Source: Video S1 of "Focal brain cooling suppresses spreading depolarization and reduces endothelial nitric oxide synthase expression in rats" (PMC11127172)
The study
The authors put 1 M potassium chloride (KCl) on the cortex of urethane-anaesthetised adult male Sprague-Dawley rats, a standard way to provoke spreading depolarization, and record brain temperature, electrocorticogram and blood flow with the brain surface kept warm or cooled to 15°C.

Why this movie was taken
It shows two-dimensional cerebral blood flow by laser speckle flow imaging, sampled at 1 Hz. It appears to be a non-cooling animal (perfused with warm saline); this is inferred from the text, as the caption gives no group. Colour codes flow in arbitrary units, presumably blue low and yellow to red high. The large bright rectangle is the cranial window over one hemisphere. The small opening at left is presumably the burr hole where a KCl-soaked cotton ball is placed, posterior to the window. Thin dark lines in the window are artifacts of thermocouples and electrodes. No clock or scale bar; playback speed is not stated.

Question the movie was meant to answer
Does blood flow across the exposed cortex change after KCl is applied at the burr hole, and if so where, when and how?

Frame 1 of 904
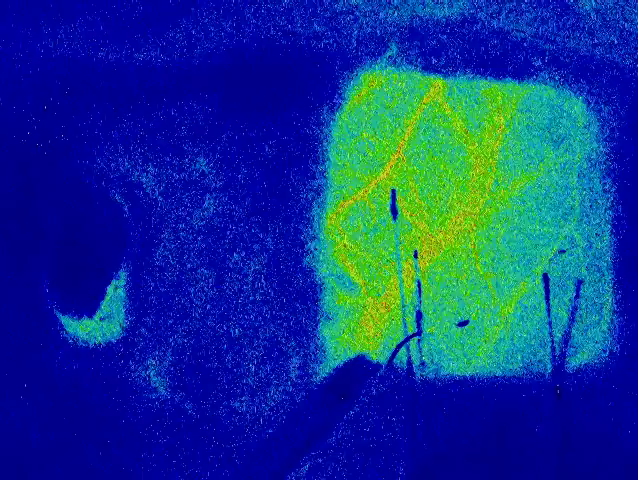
The cerebral cortex feeds its neurons and astrocytes through surface (pial) arteries, which send penetrating arterioles down to a capillary bed that drains back into pial veins. Neurons keep their resting potential because Na⁺/K⁺-ATPase, with help from astrocytes, holds extracellular K⁺ near 3 mM, and neurovascular coupling matches arteriolar tone to this metabolic demand. The experiment challenges that balance: 1 M KCl at the posterior burr hole should depolarize the cells beneath it, and in other work K⁺ and glutamate released by such cells recruit their neighbours, so that a depolarization wave creeps through grey matter at a few millimetres per minute. Laser speckle reports only the vascular response, not the depolarization itself.

At present the cortex appears perfused and undisturbed. Pial vessels carry the fastest flow, standing out as branching tracks above an intermediate parenchymal signal; the narrow, sharply outlined one may be an artery and the broader, diffuse ones veins, though speckle alone cannot settle this. Flow reads lower in the anterior part of the window, perhaps because of fewer large vessels, or because of surface curvature and fluid depth. No band of altered flow crosses the tissue. The burr hole is mostly without signal, perhaps because the cotton already covers it, so the moment of KCl application is uncertain.

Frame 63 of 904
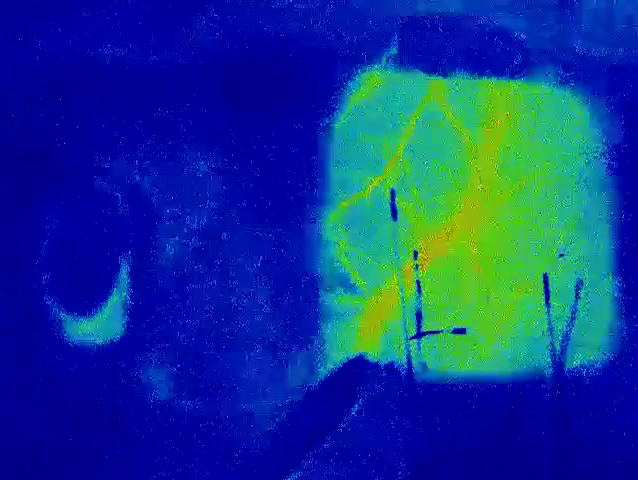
A wave of raised blood flow, the expected vascular signature of spreading depolarization, has swept the cortex from back to front. Flow held steady until the posterior cortex, nearest the burr hole, became hyperaemic. The anterior cortex then rose above its starting level while posterior flow fell below its own. Probably the passing depolarization released K⁺, prostanoids and other dilators that relaxed arterioles; posterior arterioles then constricted, beginning the post-wave oligaemia known in rats. No clear dip precedes the hyperaemia.

The narrow pial vessel carried its fastest flow during the posterior surge and then slowed, consistent with an artery. The broad vessels still run fast, as expected of veins draining hyperaemic tissue.

One correction: an instrument appears beside the burr hole and its covering changes shape before the wave, so KCl was probably applied then rather than before the movie. Without a known playback speed or scale, the wave's speed cannot be calculated.

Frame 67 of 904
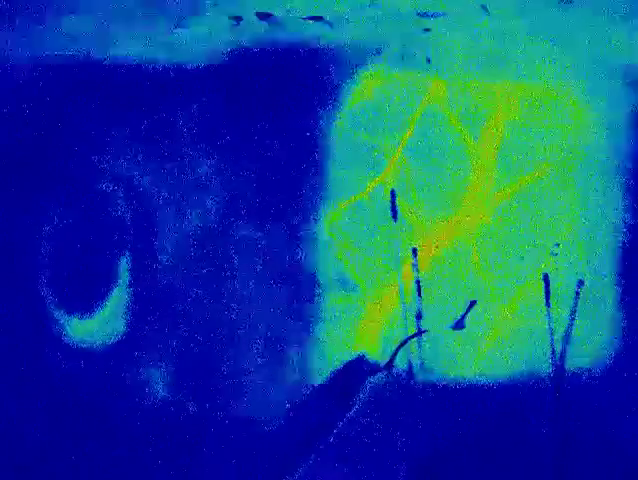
The anterior cortex is losing its hyperaemia, as the posterior cortex did before it, so the raised flow now looks like a transient that started at the back and also ended there first. Anterior parenchyma drops to an intermediate level while the broad pial vessels keep carrying fast flow. A side branch in the anterior cortex now stands out because the tissue around it has dimmed. Arteriolar dilation is probably ending as Na⁺/K⁺-ATPase and astrocytes clear K⁺ and vasodilators wash out. Whether the anterior cortex will go below its starting level, as the posterior did, is not yet clear.

Most of the drop falls between two adjacent frames, as a nearby lead shifts, so its abruptness may reflect a recording gap or video refresh rather than sudden vasoconstriction.

The later slight brightening along one window edge is probably not a second wave: signal also rises outside the window, more likely from moving saline decorrelating the speckle.

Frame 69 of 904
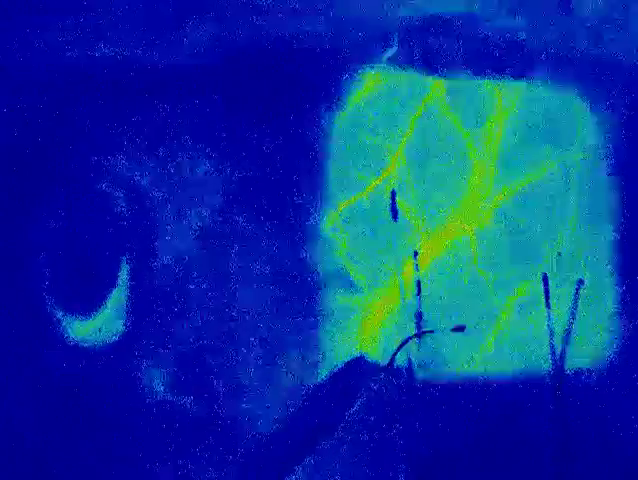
The cortex has let its first wave pass and now runs below its starting flow, so it has probably entered post-wave oligaemia. Parenchymal flow reads at a fairly even, intermediate level from back to front. That is far under the starting level posteriorly and around the trunk, slightly under it beyond the trunk, and only the far anterior margin is still near its start. In other rats, pial arterioles narrow slightly after a first spreading depolarization and flow settles near two thirds of baseline (PMC6856663). The pial vessels still carry the fastest flow, and fine branches off the broad, probably venous trunk have become distinct again.

The last step down is too abrupt to be arteriolar constriction alone. It happens at once over the whole window, without direction, and the signal beside the window vanishes with it as a lead shifts, while the burr-hole signal barely changes. Settling saline or the end of a movement explains that part, and supports the earlier reading that the brightening was not a second wave. Setting the brightened frame aside, anterior flow still falls from its hyperaemia to below its starting level, so a real decline lies underneath. No spreading front crosses the tissue.

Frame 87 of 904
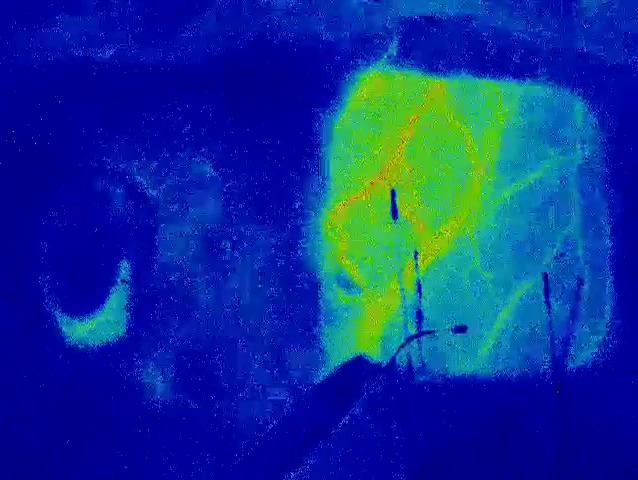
A second wave of hyperaemia is entering the cortex, presumably because KCl still at the burr hole has triggered another spreading depolarization. Neurons there must have restored their ion gradients and left the refractory period. Flow first rises in one posterior corner of the window, then the raised zone advances obliquely forward, now reaching roughly the broad venous trunk. Unlike the earlier brightening, this rise has a moving front, while signal outside the window hardly changes, so vasodilation is the better explanation.

The narrow pial vessel speeds up again, as in the first wave, fitting arterial dilation. A fine branch joining the trunk quickens before all the surrounding tissue does; it may be a vein draining hyperaemic cortex, or dilation conducted along an artery.

Anterior flow sinks gradually before the front appears and stays low, which favours post-wave oligaemia from the first depolarization over constriction at the new front. No clear dip leads the front.

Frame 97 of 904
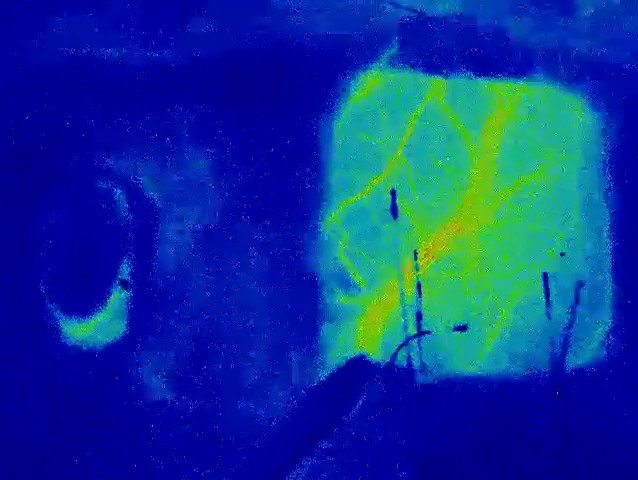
The second hyperaemic wave has crossed to the anterior cortex while the tissue behind it recovers, so each patch of cortex gets only a brief rise in flow. Posterior parenchyma drops to an intermediate level as the raised zone passes the broad trunk and spreads forward, leaving the far anterior margin lowest. Because back and front change in opposite directions, a shift in gain or whole-brain movement cannot explain this. Arterioles are probably dilating at the front and regaining tone behind it. The anterior rise starts from a low level and peaks below the posterior one, perhaps because oligaemia from the first wave limits dilation.

The narrow vessel slows along with the posterior tissue, whereas the broad trunk quickens and is only now starting to slow, as expected of an artery and a draining vein, although the trunk's more anterior position could also delay it. The fine branch seen earlier slows with the narrow vessel and appears to arise near it, so an arterial branch now seems likelier than a vein.

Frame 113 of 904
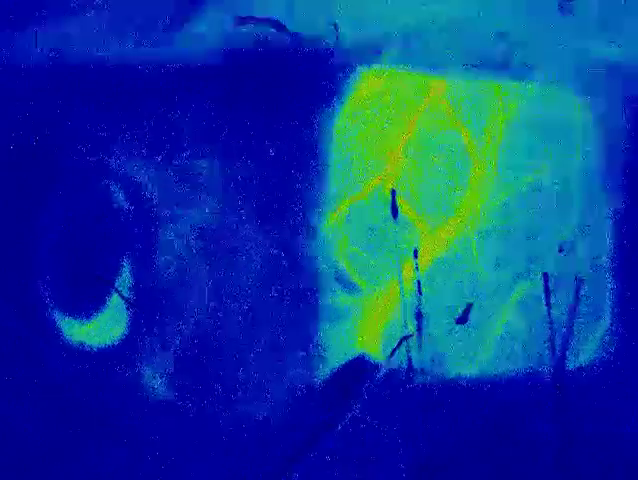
A third hyperaemic wave is entering the cortex from the same posterior corner, so KCl is probably still triggering spreading depolarizations each time the tissue beneath it recovers. Between waves, the anterior cortex first lost its hyperaemia, then sank to a low level as arterioles probably constricted into oligaemia. The new rise then began posteriorly and advanced obliquely, now fading toward the broad trunk. The slight anterior lift at the end is doubtful, because signal beyond the window rises too as leads shift.

The fine branch again quickens before most tissue around it. This time it seems to continue past the narrow vessel into the hyperaemic corner, and it speeds up before the narrow vessel clearly does. That fits a vein carrying faster flow from the corner into the trunk, so my earlier preference for an artery now looks wrong, though speckle cannot show flow direction. The narrow vessel then accelerates, as in both earlier waves, consistent with arterial dilation.

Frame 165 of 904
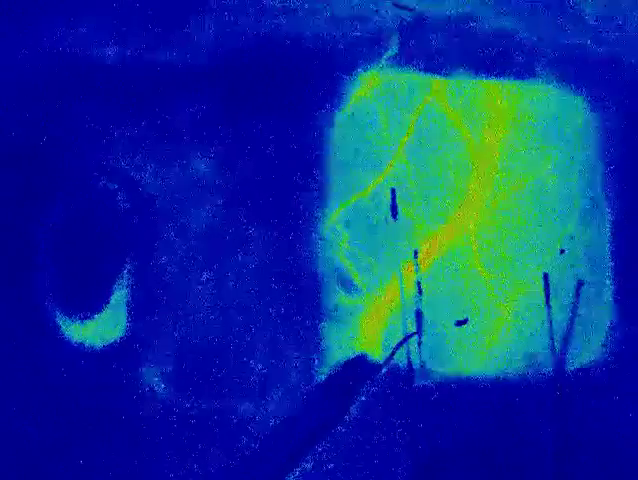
A fourth hyperaemic wave is crossing from posterior to anterior cortex, and it covers more tissue than the third. The third wave gathered around the broad trunk and then did reach the anterior cortex, most strongly on the corner's side and faintly at the far anterior margin, while it largely spared the side away from the corner. Anterior flow then sank back to a low level, in line with continuing oligaemia. The fourth wave peaked about 42 frames after the third, against 28 between the second and third, so neurons and arterioles may have had more time to recover.

This wave also enters along more of the posterior edge, including tissue the third had spared, suggesting a different path through partly refractory cortex. Signal from the region between the burr hole and the window rises a few frames before the posterior edge peaks, as expected of a wave arriving from the burr hole. Posterior flow has now dropped back while tissue beyond the trunk is hyperaemic and its side branches quicken.

The narrow vessel speeds up first, before most tissue, probably through arterial dilation near the posterior edge, and slows as the wave passes. The fine branch quickens slightly after it, so its earlier lead was not a fixed order and is weaker evidence that it is a vein.

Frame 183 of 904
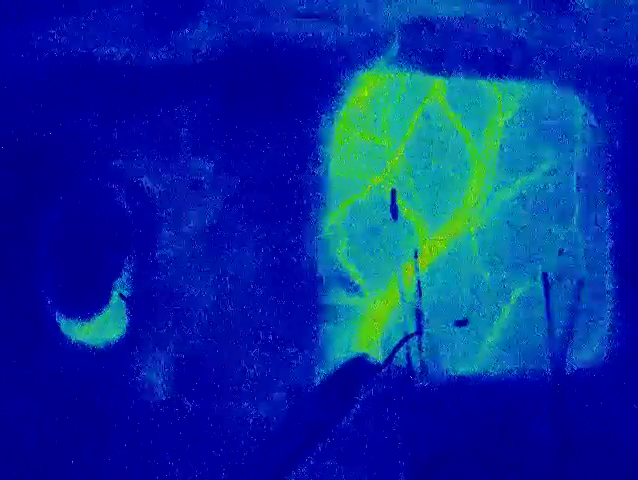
A fifth hyperaemic wave is starting in the same posterior corner as the second and third, while the anterior cortex sinks into low flow after the fourth. Anterior tissue loses its hyperaemia first, but the broad trunk and its side branches keep fast flow for longer and then fade gradually, as expected of veins still draining recently dilated tissue. Anterior parenchyma then falls well below posterior tissue, probably as arterioles constrict into oligaemia again. The corner rises only at the end. These opposite changes argue against a shift in gain.

The fine branch into the trunk has quickened again, before most tissue around it and with no clear acceleration in the narrow vessel. It led in the third wave, which also began in this corner, but lagged in the fourth, which entered along more of the edge. That dependence on entry site makes a vein draining the corner likelier again, though conducted arterial dilation remains possible.

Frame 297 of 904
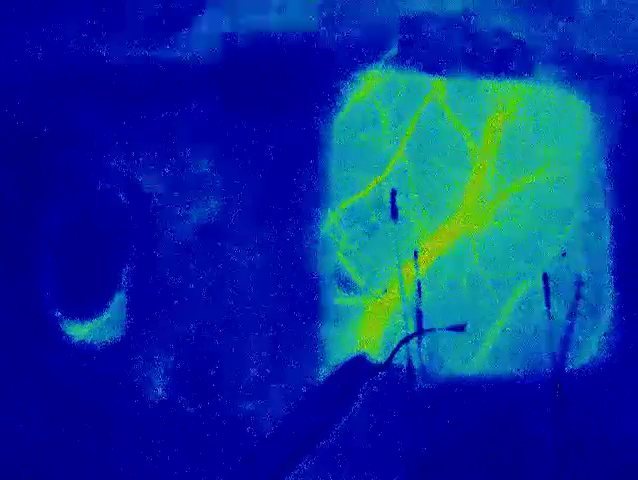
The cortex keeps cycling through spreading depolarizations, probably because KCl at the burr hole retriggers each one once the tissue regains its ion gradients. Four hyperaemic waves run through this interval, 25 to 36 frames apart. The fifth leaves the posterior corner. The sixth starts there too but takes in more of the posterior edge, the seventh rises along the edge and corner almost together, and the eighth keeps to the corner's side. Each time posterior flow falls back and the anterior cortex rises 13 to 16 frames after the corner peaks, so all four cross. The fifth, seventh and eighth stay mainly on the corner's side, perhaps because tissue on the other side is still refractory.

The burr-hole covering is briefly lifted and settles in a new shape while the sixth wave is already in the window, so that handling cannot have started it.

The narrow vessel peaks with each posterior surge and slows as it passes, whereas the trunk and its anterior side branch quicken later, again fitting an artery and draining veins. The fine branch brightens in corner and broader entries alike, so it follows posterior hyperaemia but its identity remains unresolved.

Arterioles still dilate with each wave, so repetition has not abolished neurovascular coupling. In other rats, too, recurrent waves dilate pial arterioles about as much as the first (PMC6856663).

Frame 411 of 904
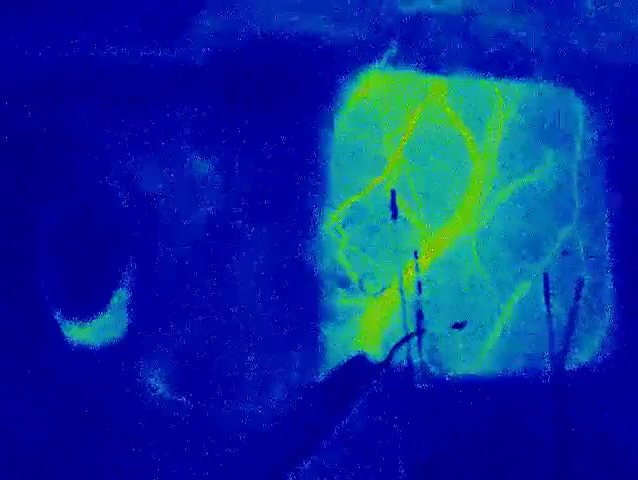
The cortex is still generating spreading depolarizations, but its anterior part spends most of this interval in low flow, probably because arterioles there constrict after each wave. The anterior hyperaemia of the eighth wave fades first. A strong ninth wave then enters along the posterior edge, surrounds the broad trunk and crosses. After a longer lull a tenth, weaker wave rises on the posterior edge away from the corner, fades between the narrow vessel and the trunk, and is followed by only a slight anterior rise, on the corner's side. Some 25 frames after the tenth an eleventh appears in the posterior corner, which the tenth had raised only weakly. The region beside the burr hole on that same side brightens just before, so it probably arrived from the burr hole through tissue that was not refractory. The burr-hole covering also changes shape between these two waves.

The corner-draining vein idea gains support. With the corner hyperaemic, the fine branch runs fast into the trunk, and the trunk stays fast from that junction onward, while its limb toward the window edge near the corner is slower. A tributary adding fast blood to the trunk would do this, though speckle cannot show direction. The narrow vessel is also fast, again fitting arterial dilation.

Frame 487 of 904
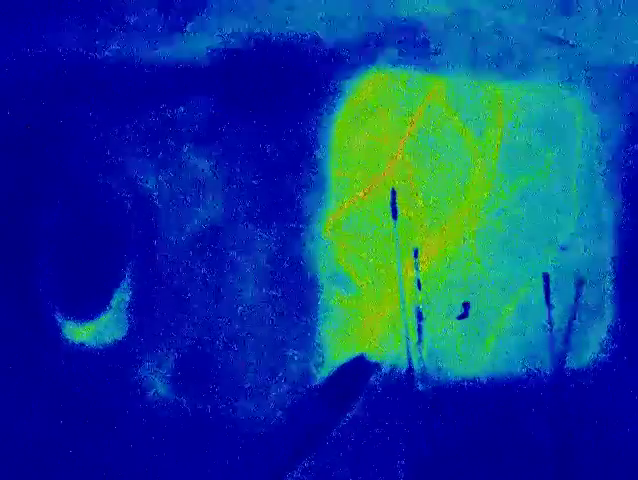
The cortex is still firing spreading depolarizations, and recovery between them still lets arterioles dilate strongly. The corner hyperaemia fades without a clear rise beyond the trunk, so this eleventh wave probably stopped short or evoked too little dilation there. After a low-flow lull the corner rises again. That twelfth wave passes the trunk on the corner's side and then spreads through the whole anterior cortex as posterior flow falls, even though it had left the posterior edge away from the corner almost untouched. Flow then drops throughout, and now a strong thirteenth surge fills the whole posterior edge.

The posterior-to-anterior gradient makes this last surge a real wave, and the narrow vessel leads it, as an artery would. Posterior flow was already almost this high just before the signal outside the window rose, so its strength is real. The slight anterior lift appeared only together with that outside signal and a lead shift, so it is doubtful.

The drainage idea strengthens: the fine branch runs fast when the corner is hyperaemic, whereas the trunk's edge-side limb and anterior side branch quicken when anterior tissue is. Veins draining separate territories would do this.

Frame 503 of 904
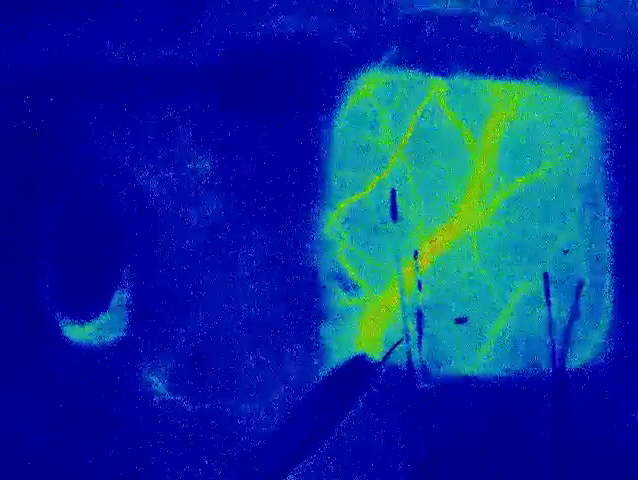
The cortex has carried this latest wave forward and is now recovering behind it, with the pial veins probably still draining the extra blood. The hyperaemia leaves the posterior edge, gathers around the broad trunk, then spreads more weakly into anterior tissue as posterior flow falls. Arterioles are probably regaining tone at the back while those ahead dilate.

The posterior surge stayed strong after the signal outside the window first fell, and the slight anterior lift vanished with that signal, as suspected. Anterior tissue now sits above that low level although outside signal is low again, which supports a real but weaker response there.

The narrow vessel slows with posterior tissue, like an artery. The trunk's edge-side limb quickens as the wave reaches it, and the anterior side branch follows. Both stay fast after the parenchyma dims, further supporting venous drainage of separate territories.

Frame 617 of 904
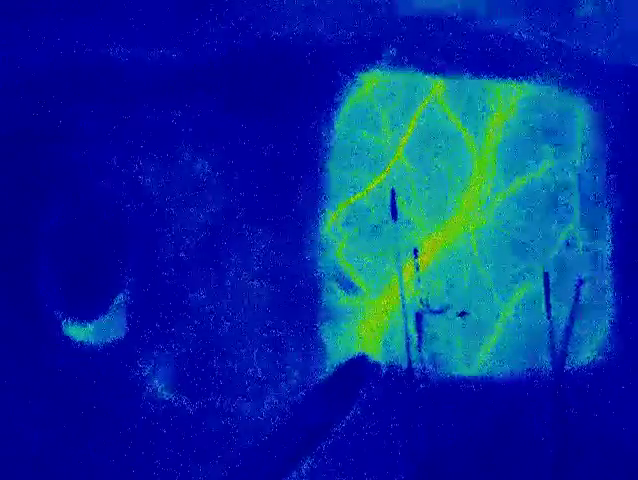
The cortex is still cycling through spreading depolarizations, and its arterioles can still dilate strongly when a wave reaches them. After a low-flow lull, hyperaemia rises along the posterior edge. Anterior tissue then brightens as posterior flow falls, so this wave crossed the broad trunk. A later surge takes a different route: it begins on the posterior edge away from the corner, sweeps into the corner while the edge where it began recovers, and then passes the trunk. The burr-hole covering is being handled just before it enters, so fresh KCl contact at a new spot could explain the new entry site, although that is a guess.

This second surge also crosses. Anterior tissue rises as posterior flow falls, first on the side away from the corner and then nearer the corner's side, and the trunk's edge-side limb and anterior side branch quicken with it. Both have now fallen back and anterior flow is low again, consistent with oligaemia.

The narrow vessel outruns the trunk at each posterior surge, then slows as the trunk and its branches quicken, again fitting arterial supply followed by venous drainage. Thin vessels near the anterior margin stand out mainly when tissue flow is low, probably through contrast rather than dilation.

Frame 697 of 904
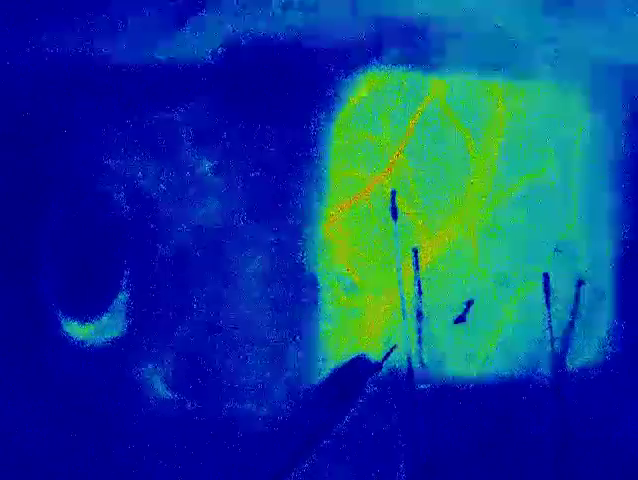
The cortex completes another spreading depolarization and then starts a new one, so KCl probably still retriggers waves and arterioles still respond strongly. After a lull, hyperaemia fills much of the posterior edge while anterior flow stays low. The raised zone then moves to the trunk and, more weakly, beyond it as posterior tissue falls back, so this wave probably crossed. Flow next settles to a second lull, and now the whole posterior edge surges again. Anterior tissue appears raised too, but signal outside the window rises and a lead has shifted, so that part is doubtful.

Both lulls look alike, with anterior flow below posterior. Vascular tone is probably returning to a similar oligaemic state after each wave rather than visibly falling further.

The narrow vessel and the fine branch speed up with both posterior surges. The trunk's edge-side limb quickens only when the first reaches it, again fitting arterial supply to the back and separate venous drainage, although the fine branch could still be arterial.

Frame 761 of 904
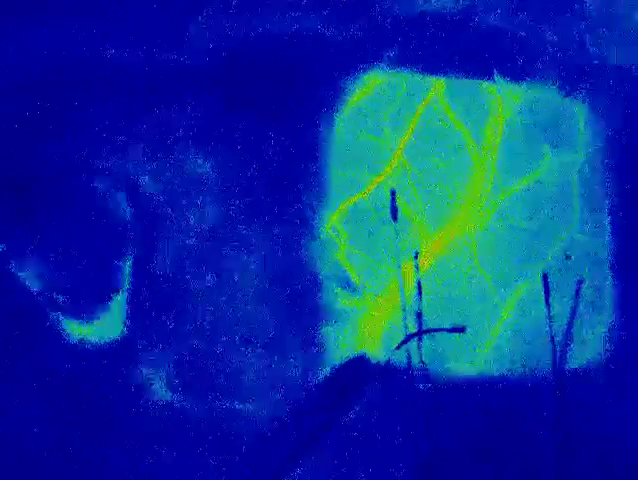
The cortex finishes one spreading depolarization and starts a much weaker vascular response, probably while arterioles or neurons are still recovering. The earlier hyperaemia leaves the posterior edge and fills the tissue between the narrow vessel and the trunk. Anterior tissue then rises while the signal outside the window is low, to about the height seen after earlier waves, and only later sinks to its usual low level. This wave therefore did cross.

After a lull, the narrow vessel accelerates sharply while tissue rises modestly, mainly on the posterior edge away from the corner, again fitting arterial dilation. The tissue between the narrow vessel and the trunk hardly responds, and no anterior rise is seen, so the response faded near the edge. The depolarization probably stopped there, or evoked too little dilation further on. Both vessel and tissue have now fallen back, and the trunk runs slightly faster near its junction with the fine branch, as expected of a draining vein.

A new patch of signal beside the burr hole suggests its covering has moved, perhaps through handling of the cotton, which could change KCl delivery.

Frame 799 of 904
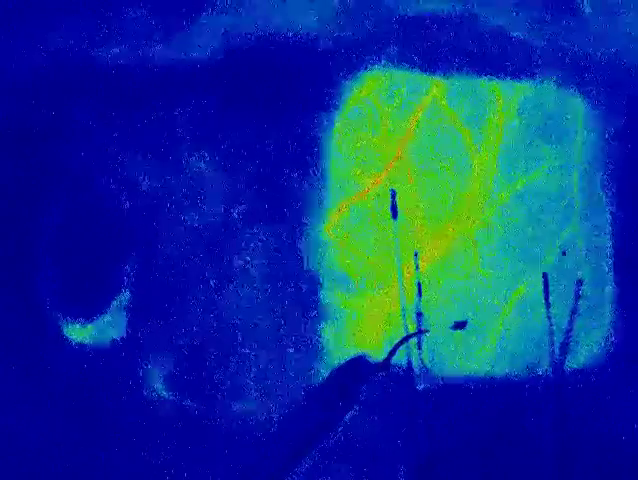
The cortex launches another spreading depolarization, and its arterioles answer more strongly than in the preceding weak response. During the long lull beforehand, anterior tissue stayed in low flow without any rise. The weak wave was therefore not merely late: it probably stopped short or evoked too little dilation.

Hyperaemia then appears along the posterior edge, strongest where the narrow vessel meets it, and spreads to the broad trunk while anterior tissue stays low. This direction argues against a gain change; the signal beyond the window had flickered up only once, earlier in the rise. The narrow vessel accelerates sharply ahead of the posterior tissue, whereas the trunk quickens near the fine branch only afterwards, again fitting arterial supply and venous drainage.

The extra patch at the burr hole has gone and the covering has settled, so it was probably disturbed only briefly. Longer recovery or fresh contact with KCl could explain the stronger response.

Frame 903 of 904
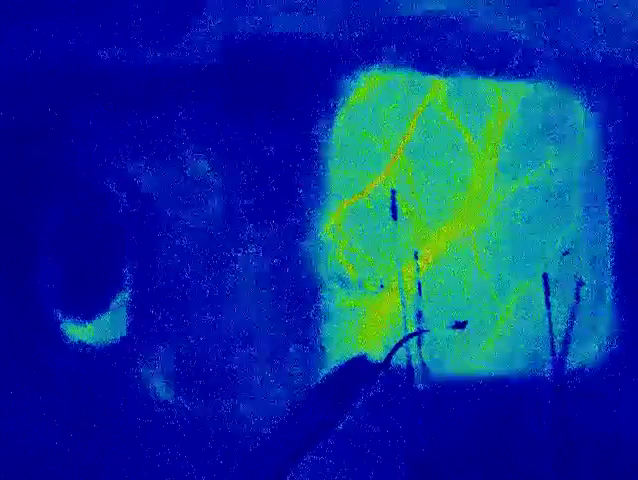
The cortex carries one spreading depolarization forward, then produces another whose hyperaemia stops near the trunk, and ends in a lull. Posterior flow falls first. The raised zone then passes the trunk into the anterior cortex on the side away from the corner, where the anterior side branch and the trunk's edge-side limb quicken with it, while anterior tissue on the corner's side barely responds.

The longest gap between waves follows, about 78 frames from peak to peak. Hyperaemia then returns along the posterior edge around the narrow vessel, sweeps into the corner and fills the tissue up to the trunk as strongly as earlier waves did. Yet most anterior tissue stays low, so this depolarization probably stopped near the trunk or evoked too little dilation beyond it. KCl is probably still triggering waves at the close.

The narrow vessel's curved continuation along the posterior edge speeds up with it, as one arterial tree would; the trunk's later rise again fits venous drainage. In the closing lull, posterior flow stays above its level earlier in this interval but still below where it began, so oligaemia there may be easing.

Overall, arterioles keep responding to repeated waves, mostly from back to front, but anterior responses are less reliable than posterior ones.

